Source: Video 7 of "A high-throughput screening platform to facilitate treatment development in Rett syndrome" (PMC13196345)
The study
The authors differentiate human stem cells with MECP2 mutations, and matched controls, into astrocytes and neurons, and screen drugs and siRNAs for effects on mitochondrial membrane potential. One gene they follow up is LRRC17, which encodes a secreted protein.

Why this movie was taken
It belongs to a set of live recordings of spontaneous cytosolic calcium in cultured astrocytes: wild type, MECP2 mutant, and mutant transfected with LRRC17 siRNA (a pool or one of four single siRNAs) three days earlier. The file has no caption; from the numbering it is probably mutant astrocytes with a single siRNA, perhaps #4, but this is not certain. The mutation is also unclear (R294X in the figure legend, T158M in the text). Cells are loaded with the calcium dye Fluo-4 (brighter when calcium rises), shown in false colour, apparently from dark blue (low) to red (high). Single panel, 266 frames. The printed clock runs from 00:00 to 04:25, apparently min:s, or about 1 s per frame; the methods state one frame every 2 s. Scale bar 100 µm.

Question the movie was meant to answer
Does calcium change spontaneously in these astrocytes, in which cells, how often and how strongly?

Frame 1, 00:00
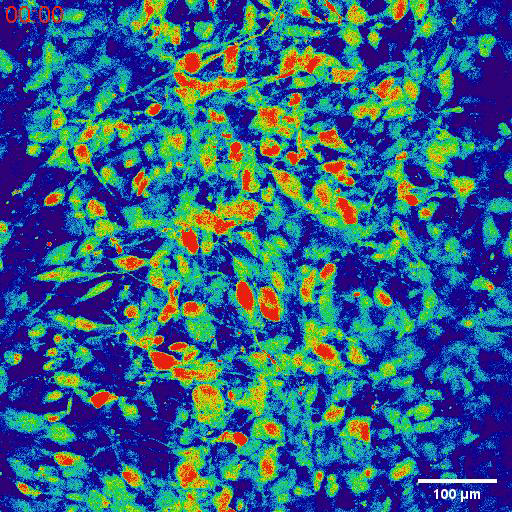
This is a crowded culture of stem-cell-derived astrocytes, probably MECP2 mutant and treated three days earlier with one LRRC17 siRNA. Flat polygonal cells overlap with compact spindle-shaped ones, and a few send thin processes 100 µm or more across their neighbours, so the population is mixed in shape and perhaps in maturity.

Astrocytes do not fire action potentials as neurons do. In other work, their cytosolic calcium is held near 100 nM by pumps in the plasma membrane and ER, and rises when receptors that make IP3 open ER release channels, or when calcium enters from outside. Mitochondria take up part of each rise, which links calcium to the membrane potential screened in this study. Gap junctions and released ATP can pass a signal to neighbours. The recording asks whether such rises occur here without a stimulus.

At the start, Fluo-4 signal differs widely between cells: scattered somata sit at the top of the scale while many flat neighbours are dim. Fluo-4 is not ratiometric, so a bright cell may have high calcium, more dye, or simply a thicker, rounder body; some could be stressed cells with sustained calcium. One frame cannot separate these. Only change over time within a cell will reveal activity, and further rises in the saturated cells would be hidden.

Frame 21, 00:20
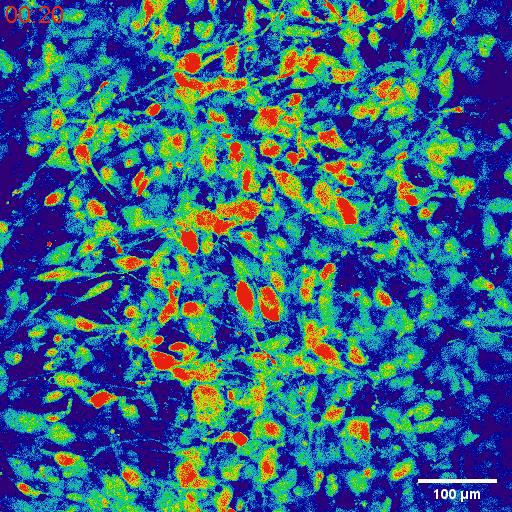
A small minority of the astrocytes raise their cytosolic calcium without an added stimulus, each at its own time. In the enlarged angular cell, Fluo-4 climbs steadily through the upper body, while its lower arm hardly changes and the outline holds, which argues against movement. A thin process lying along a spindle-shaped cell brightens between about 00:05 and 00:10, most in its swollen tip, and is still raised at 00:20; the spindle-shaped cell beneath does not follow, so the process probably belongs to another cell. In the lower half of the culture, a cell against a saturated soma rises from about 00:14, and a cell at the right margin climbs slowly. No front sweeps between them, so widespread gap-junction or ATP-driven spread is not evident here.

These rises outlast several seconds, which would fit IP3-driven ER release, probably with calcium entry sustaining it, as in other astrocytes. The dye cannot distinguish the sources.

The whole field also brightens by a few per cent, so uniformly that optical settling is likelier than calcium; only the cells that outrun it count as active. Most cells, including the brightest somata, do no more than this. That makes it unlikely that many bright somata were caught in brief transients at the start; heavier dye loading, thickness or sustained calcium all remain possible.

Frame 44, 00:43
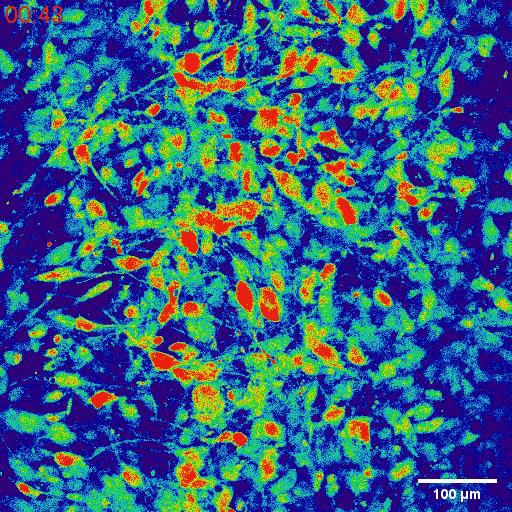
One astrocyte in the lower right of the culture goes through nearly a whole calcium transient: after a slow creep during the first 20 s, Fluo-4 jumps through its soma between 00:20 and 00:24, is halfway down by about 00:37 and nears baseline by 00:43. The rise takes about 4 s and the fall 15 s or more by the printed clock, or about twice that if frames are 2 s apart. Such asymmetry would fit rapid opening of ER release channels or calcium entry, followed by slower clearance through ER and plasma-membrane pumps, with mitochondria probably taking a share. The slow creep beforehand could be a gradual build-up towards a release threshold. The dye reports only the net result.

The cells raised at 00:20 follow different courses. The thin process has lost most of its signal, and the cell beside the saturated soma has partly recovered. The angular cell goes on climbing until about 00:30 and has only fallen back to its 00:20 level by 00:43, and the cell at the right margin peaks as late as about 00:39. So a rise can last from a few seconds to well over half a minute, depending on the cell.

No neighbour jumps with the newly active astrocyte, which again favours cell-autonomous signalling, and most of the culture stays steady.

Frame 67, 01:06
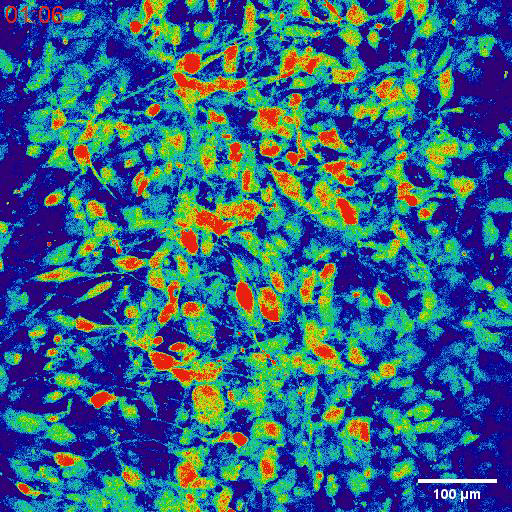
New calcium rises continue while earlier ones are cleared. A dim, flat cell toward the right margin jumps within about a second at 00:46, its whole body brightening together, and then declines over the next 20 s. Its signal never nears the top of the scale, so a thin or lightly loaded cell can give a clear transient that is easily overlooked. At the upper edge, a rounded soma about 15 µm wide climbs from about 00:43, reaches the top of the scale by 01:05 and stays there. The two courses suggest different control: a brief, rapidly ended release in one, and in the other a sustained rise that entry through the plasma membrane may help to maintain, although stress could also do this. A cell beside the astrocyte that fired at 00:24 rises more modestly, peaking near 01:03.

In the enlarged area, the angular astrocyte now loses Fluo-4 signal through its upper body and flank, while its lower arm changes little, and it passes below its level at the start. Its outline holds and most of the culture keeps its brightness, so a real fall in calcium or a loss of dye is likelier than bleaching or movement. A tiny body nearby brightens from about 00:59; nothing links the two changes.

No wave crosses the culture.

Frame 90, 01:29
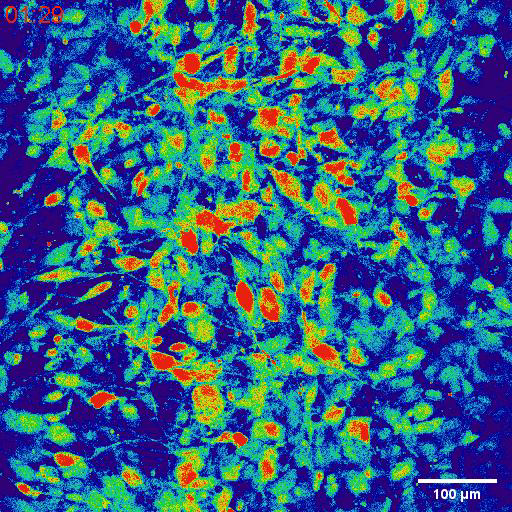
A calcium rise starts in a process and travels into its soma. In the lower half of the culture, the outer part of a thin process brightens by about 01:10, the signal runs along it as a narrow line across a neighbouring cell, and by 01:14 it enters the saturated soma. The soma's area at the top of the scale then grows from about 225 to 360 µm² by 01:27. The order gives roughly 10 µm/s within one cell, a pace at which calcium-induced or IP3-driven ER release could carry it; diffusion of calcium alone would probably be too slow. The process is already fading at 01:29 while the soma is still expanded. This saturated soma therefore keeps the ability to raise its calcium further.

The lower-right astrocyte that fired at 00:24 rises again from about 01:16, this time over more than 10 s, so its stores can support repeated transients. A flat cell left of the centre rises from about 01:19, and a narrow cell at the upper edge reaches the top of the scale by 01:25 and stays there. These cells are far apart with no front between them, so independent triggering is likelier than spread.

In the enlarged area, the upright cell reaches its lowest signal at about 01:23, well below where it began, while the adjoining lower body barely changes. So sharp a boundary suggests two overlapping cells, one of which has cleared calcium or lost dye.

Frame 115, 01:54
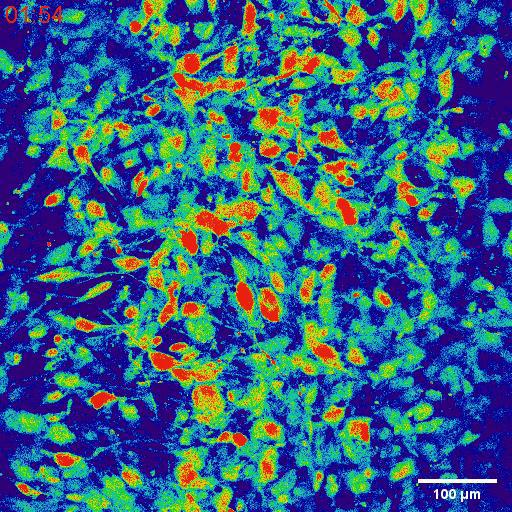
The lower-right astrocyte reaches the peak of its second calcium transient at about 01:33–01:37 and is half recovered by 01:50. It peaks lower than at 00:24 and took far longer to rise, as partly refilled ER stores or a weaker trigger could explain. A cell about 50 µm away brightens abruptly at about 01:33, as the first nears its peak. It did not respond to the first transient, so a signal passed by ATP or gap junctions is possible but coincidence is not excluded.

A slender process near the centre brightens from about 01:35, peaks near 01:39 and fades by 01:55, while the large somata beside it hold their level. The rise is visible along a thin thread leading to a small body just above. In the enlarged area, a small tapered body flares at 01:30, sinks, and flares again at about 01:53, keeping its place and shape; repeated calcium entry or release in a process ending or small cell fits better than debris.

The process that carried calcium into the saturated soma after 01:10 is close to its resting signal by about 01:40, while that soma remains expanded. Recovery there is quicker in the process than in the soma, as its higher surface-to-volume ratio would favour. The flat cell left of the centre also recovers. Most other cells stay level.

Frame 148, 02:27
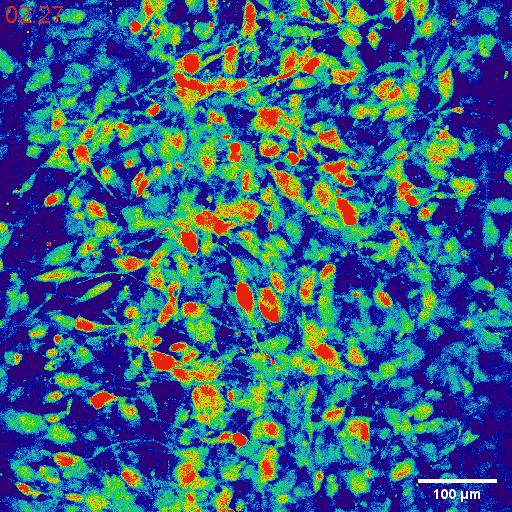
A dim cell near the right margin fires a fast calcium transient: its whole body brightens between 01:58 and 01:59, is halfway back by about 02:09 and near rest by 02:20. Its signal stays in the middle of the scale, so it is less conspicuous than the soma that fired at 00:24, but the sharp rise and slower fall are the same. A small, brighter cell about 45 µm away begins to rise at almost the same time, then climbs slowly and is near the top of the scale at 02:27. A shared trigger is possible; the very different time courses show that each cell shapes its own response.

Repeats are now clear. The flat cell left of the centre has a second, smaller rise near 02:19. The slender process near the centre, active around 01:39, brightens again within about a second at 02:25, in exactly the same place, while the large somata beside it stay level. Calcium entry or release confined to a process would fit.

In the enlarged area, the twice-flaring small body is quiet by about 02:06, and the flat cells as a group show no net change. One bright soma just above the centre slips gradually below saturation over part of its body. Slow calcium clearance could explain this; other bright somata keep their full saturated area, so uniform bleaching is less likely.

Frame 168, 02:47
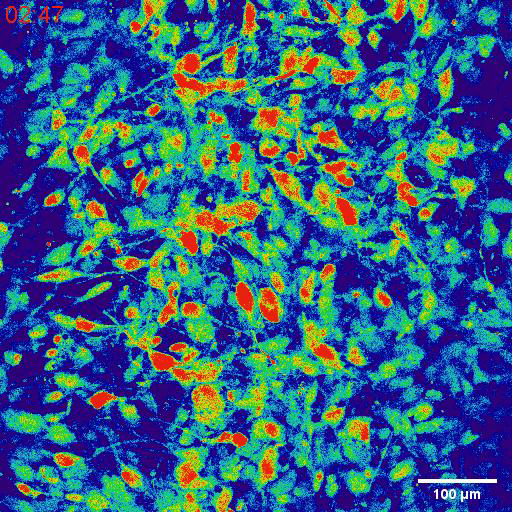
The second brief rise in the slender process near the centre ends here: calcium clearance overtakes release or entry, and its Fluo-4 signal is halved by about 02:38, 13 s after the onset, though still a little above rest at 02:47. A bright point on the thread just above it dims over the same period while the large bright somata beside it hold steady. The small body above could be the parent soma, or a separate cell. A thin process has a high surface-to-volume ratio, so modest calcium entry or pumping can change its concentration quickly.

Other processes are active too. Near the right margin, a fine process becomes visible between 02:41 and 02:46, along its length and with no comparable rise in the surrounding cells, so a local calcium rise is likely. In the upper right, a process tip only a few micrometres wide gives its fourth small pulse at about 02:28, after 01:08, 01:31 and 01:55. Spacing of 23–33 s would fit a local store or membrane that recovers between events.

The small cell that began rising around 01:57 peaks near 02:31 and is clearing its calcium by 02:47, so its rise lasted more than half a minute. The enlarged area is nearly steady. No wave crosses the culture.

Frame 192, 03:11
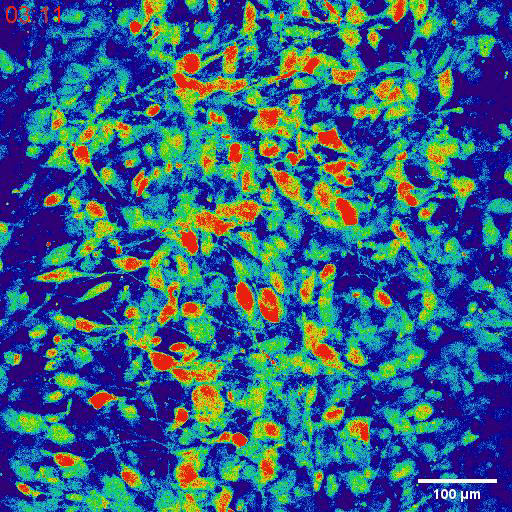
Another astrocyte fires a large, fast calcium transient. In the lower half of the culture, a cell beside a big rounded neighbour is inconspicuous until 03:01, then Fluo-4 reaches the top of the scale across its soma at 03:02 and into its tapering end a second later. The saturated area shrinks steadily from then on, and at 03:11 the soma is still high. A rise within one or two frames with slower clearance repeats the pattern seen earlier and fits the same explanation, although the dye still cannot separate ER release from entry. This cell started dim, so its low resting signal was not simply a lack of dye; low calcium or a thin body is likelier. Saturation hides the true peak. The rounded neighbour stays level and no wave follows, so the trigger appears local to one cell.

A polygonal astrocyte in the upper part of the culture behaves differently: its signal climbs over about 12 s from 02:47, reaches the top of the scale across most of the soma and holds there. The lower-right astrocyte that fired at 00:24 and again near 01:35 starts a third rise from about 03:05, so the same cell repeats at intervals of roughly 70–105 s.

A narrow cell at the upper edge, high since 01:25, dims after about 03:02, probably by clearing calcium. The fine process near the right margin has also faded. The enlarged area shows no convincing change.

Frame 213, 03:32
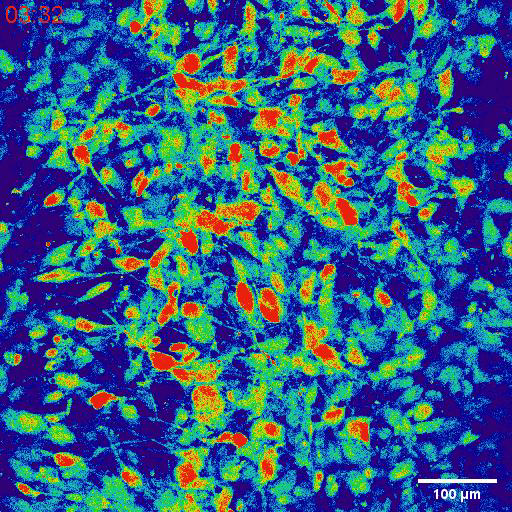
Several astrocytes raise their cytosolic calcium in quick succession. The lower-right astrocyte reaches the peak of its third transient at about 03:18, as strong as its first. The cell about 50 µm away again brightens as this happens, between 03:14 and 03:17; it has now done so in two of the three transients. ATP or gap-junction coupling is possible, but one pair cannot establish it.

Two cells roughly 200 µm apart then rise almost together. An elongated cell left of the centre starts first, at about 03:24, and climbs slowly through 03:32. A previously dim cell beside the long, saturated soma in the upper part of the culture jumps within one frame at 03:27. The jump fits rapid ER release or calcium entry; the slow climb may reflect more gradual recruitment of channels. Astrocyte calcium waves travel at roughly 9–23 µm/s in culture (PMC5640625), so one would need about 10 s or more to cross this gap, and the cells between do not respond in sequence. Coincidence is likelier, though a shared trigger cannot be excluded.

The soma beside the large rounded cell, which fired at 03:02, is half recovered by 03:25 and nearer rest by 03:32, while its neighbour stays bright, showing that adjoining cells keep separate calcium levels. Most of the rest of the culture is steady.

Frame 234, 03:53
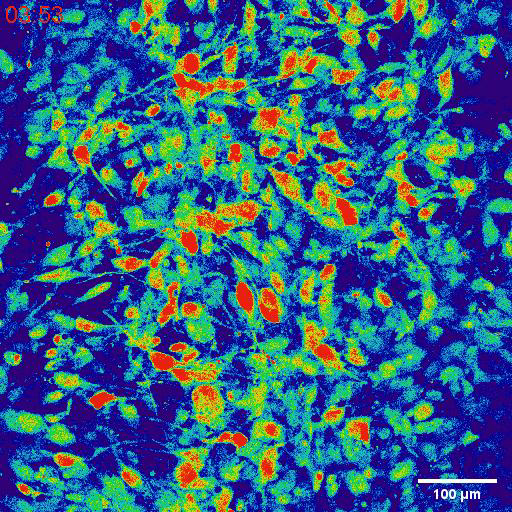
Both astrocytes that rose together at the end of the last interval now clear their calcium, on different schedules. The cell beside the long, saturated soma begins to fall at once and steadily: it is below saturation everywhere and about half recovered by 03:49, with roughly a third of its rise left at 03:53. The elongated cell left of the centre first holds a plateau until about 03:47, then fades, and has about half of its rise left at 03:53. Their paired onset therefore did not lead to matched recovery: one release seems to end quickly and leave pumping to dominate, while the other is probably sustained by continuing release or entry. It does not rule out a common trigger.

The saturated soma stays at the top of the scale while its neighbour empties, so the fall is not a field-wide focus or bleaching effect.

The lower-right astrocyte recovers from its third transient, halfway by about 03:35. Its neighbour 50 µm away rises again near 03:47 on its own, which weakens the case that it merely follows that cell.

No new large transient appears in a soma, and no wave follows the paired event. In the enlarged area, a tiny body in line with a fine process brightens abruptly at about 03:52 while most flat cells change little. A local rise in a process swelling is possible, but debris cannot be excluded.

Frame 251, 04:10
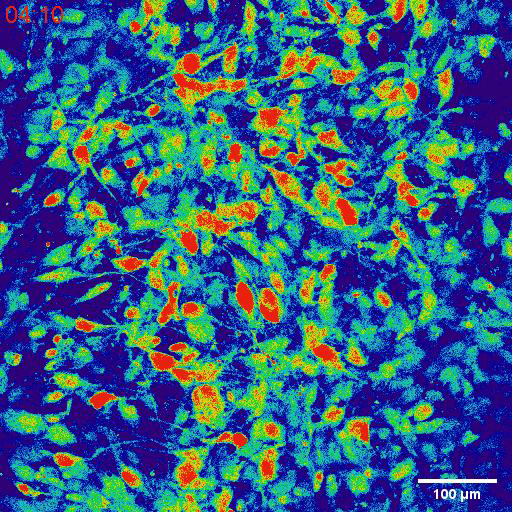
Two astrocytes start spontaneous calcium rises of very different kinds. The dim cell near the right margin that fired at 01:58 fires again at about 03:55, with nearly the same height and the same 10 s to half recovery. So close a copy suggests a regenerative, all-or-none release that resets in between. The small cell that rose beside it the first time does not respond now, so that pairing was probably not a fixed coupling.

Near the upper right of the culture, a moderately bright cell lying against an already bright neighbour begins to climb at about 04:01 and reaches the top of the scale across much of the soma by 04:05, then holds. This is more gradual than the jump at 03:02, which could mean that ER channels open progressively or that entry builds over several seconds, although saturation hides the peak. The adjoining cell shows no matching rise and no front spreads outward, so the trigger again looks local.

Two small adjoining cells about 25 µm apart change in turn: one peaks near 03:56 and falls, while the other rises from about 03:50 and is high at 04:10. A slow signal between them is possible, as is coincidence. In the enlarged area, the tiny body in line with the fine process loses most of its signal, which gives some support to a brief rise in a process swelling. Most other cells stay steady.

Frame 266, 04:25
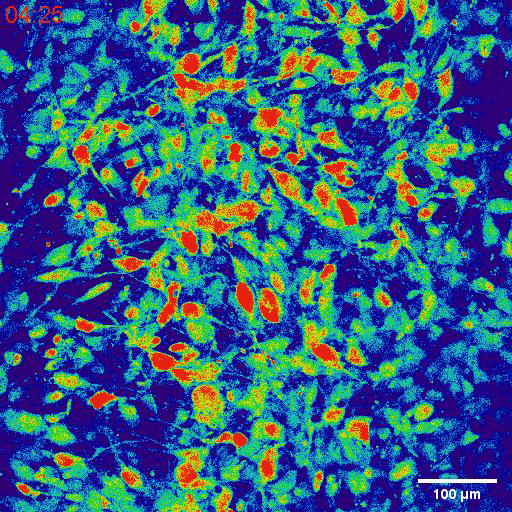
The movie ends with most astrocytes holding calcium near their existing levels. The cell near the upper right that began rising around 04:01 is still at the top of the scale at 04:25, and its saturated area has not shrunk. Its rise is therefore sustained for at least 20 s, unlike the jump-and-fall transients, and would fit continuing entry or release that matches the pumps. Its bright neighbour changes little. Of the two small adjoining cells, the second stays raised. The process tip in the upper right that pulsed repeatedly brightens more strongly from about 04:15 and stays high, so small processes remain active to the end. No wave follows, and no new soma transient is convincing.

Across the recording, these astrocytes signal without a stimulus, but only a small minority do so: about 25 distinct rises at some 20 places among a few hundred cells. Some cells and processes repeat, one of them three times. Rises last from several seconds to minutes, with varied recovery, and probably reflect ER release or calcium entry set locally. Most persistently bright somata remain unexplained, and saturation hides much of what they do, although one visibly expanded its saturated area when calcium arrived along its process. This movie alone cannot show whether MECP2 mutation or LRRC17 knockdown shapes this activity.

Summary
These stem-cell-derived astrocytes change their cytosolic calcium without an added stimulus, but only a small minority do so, and no wave crosses the culture. Two broad kinds of rise appear. Fast transients jump within one to a few seconds and take 10–25 s to fall halfway: a lower-right cell at 00:20–00:24, flat cells near the right margin at 00:46, 01:58 and 03:55, a soma at 03:02 and another at 03:27. Slow or sustained rises build over several seconds or more and can last for tens of seconds to minutes, as in a rounded soma high from 01:05 and a cell still at the top of the scale from 04:05 to the end.

Some cells repeat. The lower-right cell peaked at about 00:24, 01:35 and 03:18. In one place calcium rose in a process at 01:10 and reached its soma about 4 s later.

From other astrocytes, the rises probably reflect IP3-driven ER release or calcium entry, and the falls pumping by the ER and plasma membrane with some mitochondrial uptake. In other human MECP2-mutant astrocytes, spontaneous oscillations persist without external calcium (PMC5902163), so ER release can suffice there. The dye here reports only the net result.

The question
Yes for whether, and partly for how often and how strongly. About 25 distinct rises occur at some 20 places among a few hundred cells in 4 min 25 s by the printed clock. Small processes and tips are additional. Active cells include dim flat cells, polygonal and elongated ones, rounded somata and fine processes; at least three cell bodies, and several processes or small bodies, repeat. The count is a minimum, because weak rises and those in saturated cells escape it, and rates halve if frames are 2 s apart. Strength is only relative: Fluo-4 is not ratiometric and saturation hides the peaks. One neighbour 50 µm from the lower-right cell rose with two of its three transients but also without it, so local coupling is suggested, not shown. The same criterion gave 16, 68 and 9 events in three companion recordings (Videos 1, 2 and 6). Activity may therefore differ severalfold between cultures, but their conditions are unlabelled and dye loading or display scaling may differ, so genotype and siRNA effects cannot be judged.

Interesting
1. In the enlarged area, an upright cell climbs until about 00:30, then falls through its starting level to a floor at 01:23, where it stays flat for three minutes, leaving a faint oval, perhaps nuclear, remnant. It may have cleared raised calcium, or lost dye through a damaged membrane after a calcium overload. The lasting loss is clear, its cause is not. A calcium-insensitive second dye plus propidium iodide would separate these.

2. Processes signal in their own right. One near the centre brightens at 01:39 and again at 02:25 in the same place while the large somata beside it hold steady; a tip in the upper right pulses at least seven times; and another process leads its soma at roughly 10 µm/s. Local entry or release in processes is likely, its source unknown. Sparse membrane-targeted GCaMP, with and without external calcium, would test it.

3. Many somata stay at the top of the scale, but at least one is not static: its saturated area grew by about 60% as calcium arrived along its process. The persistent brightness could mean sustained calcium, stress, thickness or dye load. Recording at lower gain or ratiometrically, with mitochondrial potential in the same cells, would reveal hidden activity and show whether high calcium accompanies mitochondrial change.

